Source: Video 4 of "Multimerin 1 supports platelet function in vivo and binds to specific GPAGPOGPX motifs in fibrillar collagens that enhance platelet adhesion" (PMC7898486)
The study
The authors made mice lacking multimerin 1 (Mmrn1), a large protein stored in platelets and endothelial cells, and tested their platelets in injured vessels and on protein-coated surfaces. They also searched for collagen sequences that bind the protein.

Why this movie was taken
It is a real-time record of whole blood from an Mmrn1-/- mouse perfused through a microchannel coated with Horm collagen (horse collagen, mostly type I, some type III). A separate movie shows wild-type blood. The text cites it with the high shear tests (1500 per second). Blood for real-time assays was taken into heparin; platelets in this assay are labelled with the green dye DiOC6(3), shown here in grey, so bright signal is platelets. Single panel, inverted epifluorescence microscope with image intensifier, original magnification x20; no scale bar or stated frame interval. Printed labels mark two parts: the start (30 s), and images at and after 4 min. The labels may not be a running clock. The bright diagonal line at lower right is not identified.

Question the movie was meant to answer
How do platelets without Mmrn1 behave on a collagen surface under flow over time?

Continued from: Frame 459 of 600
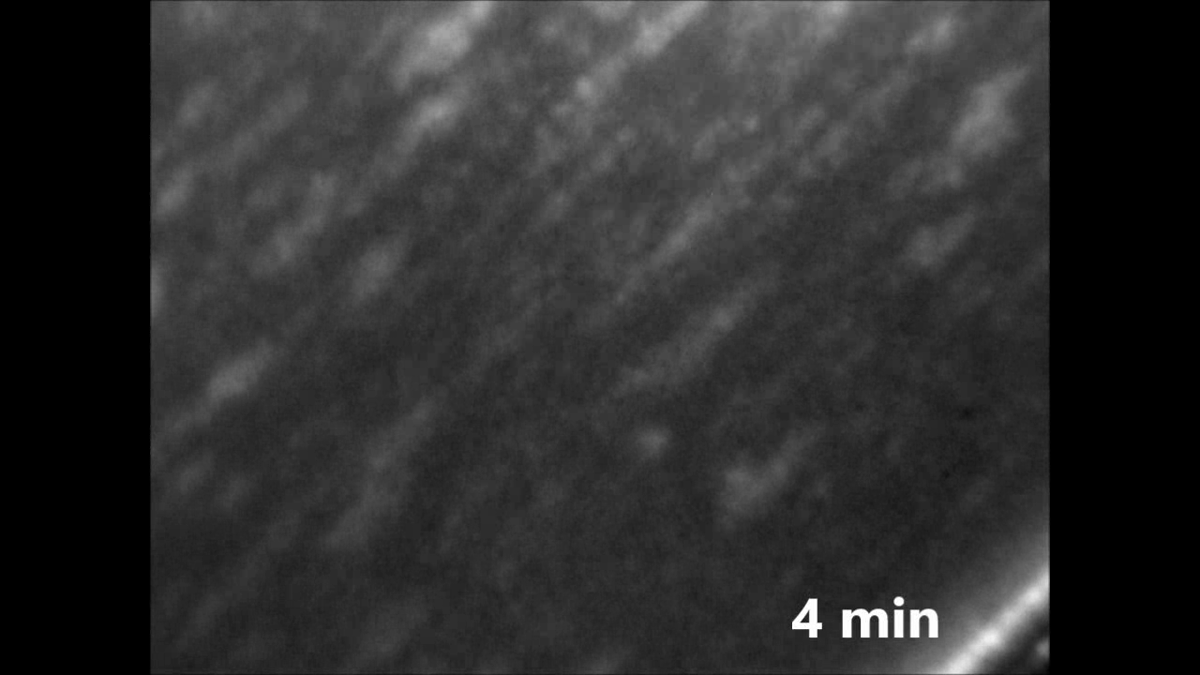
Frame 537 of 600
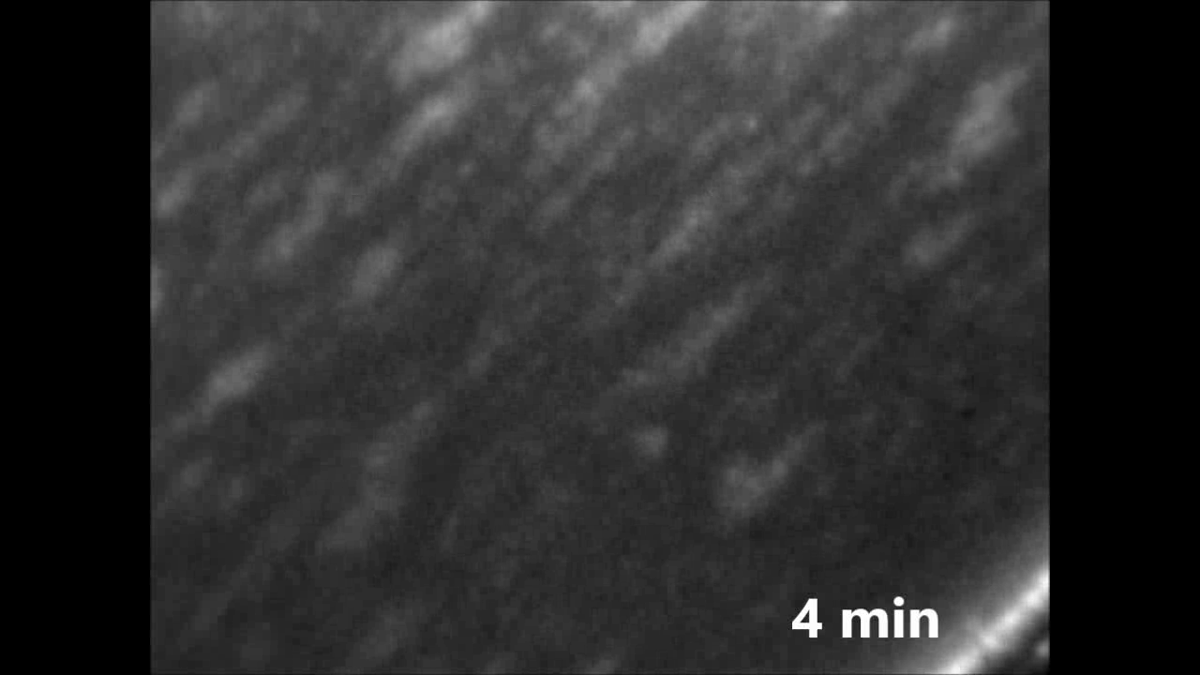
The Mmrn1-deficient aggregates stay anchored and cohesive through this longer stretch, with one small gain near its end. The two long clusters, the forked one nearest the bright line and the compact spot on open collagen keep their sites and tapered ends. Most thin DiOC6(3) streaks in the crowded area persist too, so the platelets in them are probably held as lastingly as those in the larger clusters.

On a thin streak leading upstream from one of the long clusters on more open collagen, a compact spot becomes distinct late in the interval and stays. It is probably a platelet caught on the streak, held by αIIbβ3 or by collagen and von Willebrand factor beneath, although contraction of platelets already there would look alike. Only very faint streaks on the bare collagen beyond come and go. They could be platelets skimming the surface or tethering briefly through GPIb, but they are close to the noise.

No single platelet is clearly seen creeping to a stop here, unlike in the 30 s part. Fresh capture may have slowed, or newcomers may be hidden among the clusters. Neither possibility can, without comparing wild-type blood, be attributed to missing Mmrn1.

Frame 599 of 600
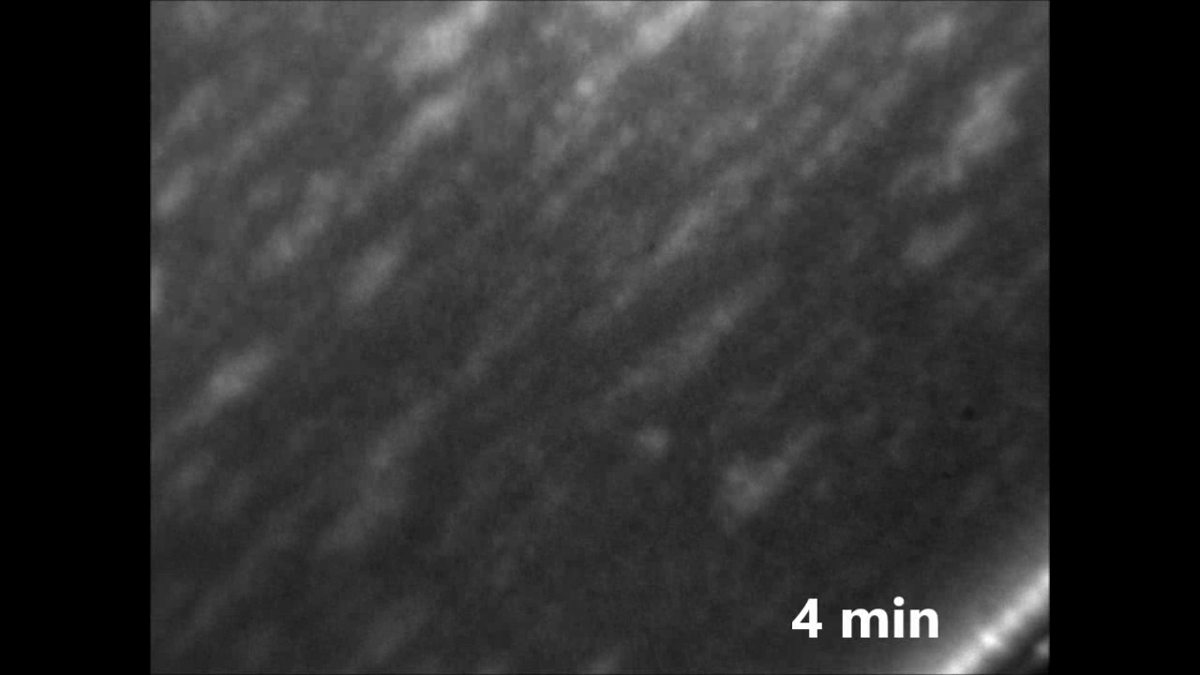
The Mmrn1-deficient aggregates end the recording anchored and cohesive, with only small rearrangements. Within one of the largest clusters of the crowded area, a bright knob near the edge fades early in the interval while the signal just downstream of it rises slightly and the cluster's outline stays the same. Platelets there may be shifting or packing closer together, as contracting aggregates do, though loss of a single platelet or a slight focus change would look similar. The compact DiOC6(3) spot that recently appeared on a thin streak holds its place to the end, as expected of a lasting capture. Other clusters, thin streaks and the compact spot on open collagen neither slip nor shed. The late brightening between them is diffuse, so it is not recruitment.

Overall, this movie shows that platelets without Mmrn1 can tether, creep, arrest and hold, and that elongated aggregates exist by 4 min, though their main growth went unfilmed. Mmrn1 is therefore not essential for these steps on Horm collagen. Whether its loss slows capture or reduces aggregate size needs the wild-type comparison and replicate measurements.

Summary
When blood flows over collagen, platelets normally tether through GPIb and von Willebrand factor, arrest through GPVI and integrins, then recruit others through released ADP, thromboxane and αIIbβ3. In the 30 s part (frames 1 to about 299), Mmrn1-deficient platelets are sparse, and most DiOC6(3)-marked ones hold their places. A few newcomers arrive, and several creep in one shared direction, probably downstream, before they stop: one by frame 15, one about two spot-widths (frames 110 to 150), and one more slowly (frames 212 to about 281). Single-platelet gains appear from about frame 35, with the clearest near frame 218. Brief glows add light without making the platelets stand out more, so they are probably stained cells or clumps passing out of focus.

After the cut, at about frame 301, the platelets form elongated, parallel aggregates with bare collagen between them. These stay anchored through frame 599, with rare small gains and some rearrangement. Their main growth was not filmed, and the molecular steps are inferred from other work.

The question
The movie answers partly. Platelets without Mmrn1 can attach, creep, arrest and gain neighbours on Horm collagen, and have formed lasting aggregates by 4 min. Mmrn1 is therefore not absolutely required for these steps. With one simple threshold, deposits cover about 7% of this field at 30 s and 12 to 13% at 4 min; the companion wild-type movie gives about 16% and 21%. Local gains are also fewer here in the 30 s part (about 17 against 62 by the same test). This fits slower or sparser build-up, and in other work mice lacking both Mmrn1 and α-synuclein had impaired adhesion to collagen at 1500 per second that added multimerin 1 corrected (PMC5175582). It is still one field per genotype, with different brightness, an unknown frame interval and a cut across the main growth, so replicate coverage measurements are needed.

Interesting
First, newcomers crept before arresting (frames 5 to 15, 110 to 150 and 212 to 281), and a long-attached platelet in the dense group slipped by about half its width (about frames 192 to 237). Losing Mmrn1 might lengthen the creeping phase, but some wild-type platelets also creep in their movie, so I am confident of the events and not of any effect. Tracking many platelets in both genotypes, with GPIb or GPVI blocked, would test it.

Second, neighbouring sites had different fates. The site of the first long creeper still holds a compact spot at 4 min, while the isolated platelet's site carries a forked cluster (frames 251 and 359). Local collagen or activation state could decide which platelets seed growth. If creep ran downstream, the fork extends upstream. I am moderately sure of the sites, but unsure they hold the same platelets. Uncut imaging with calcium and collagen labels would test this.

Third, two spots in the dense group changed shape or gained signal just as a bright flare cleared (frames 248 to 253) and stayed changed. A passing clump might have left platelets behind, or the timing may be chance. My confidence in the change is moderate and in the cause low. Faster imaging with a separate leukocyte label would separate these.

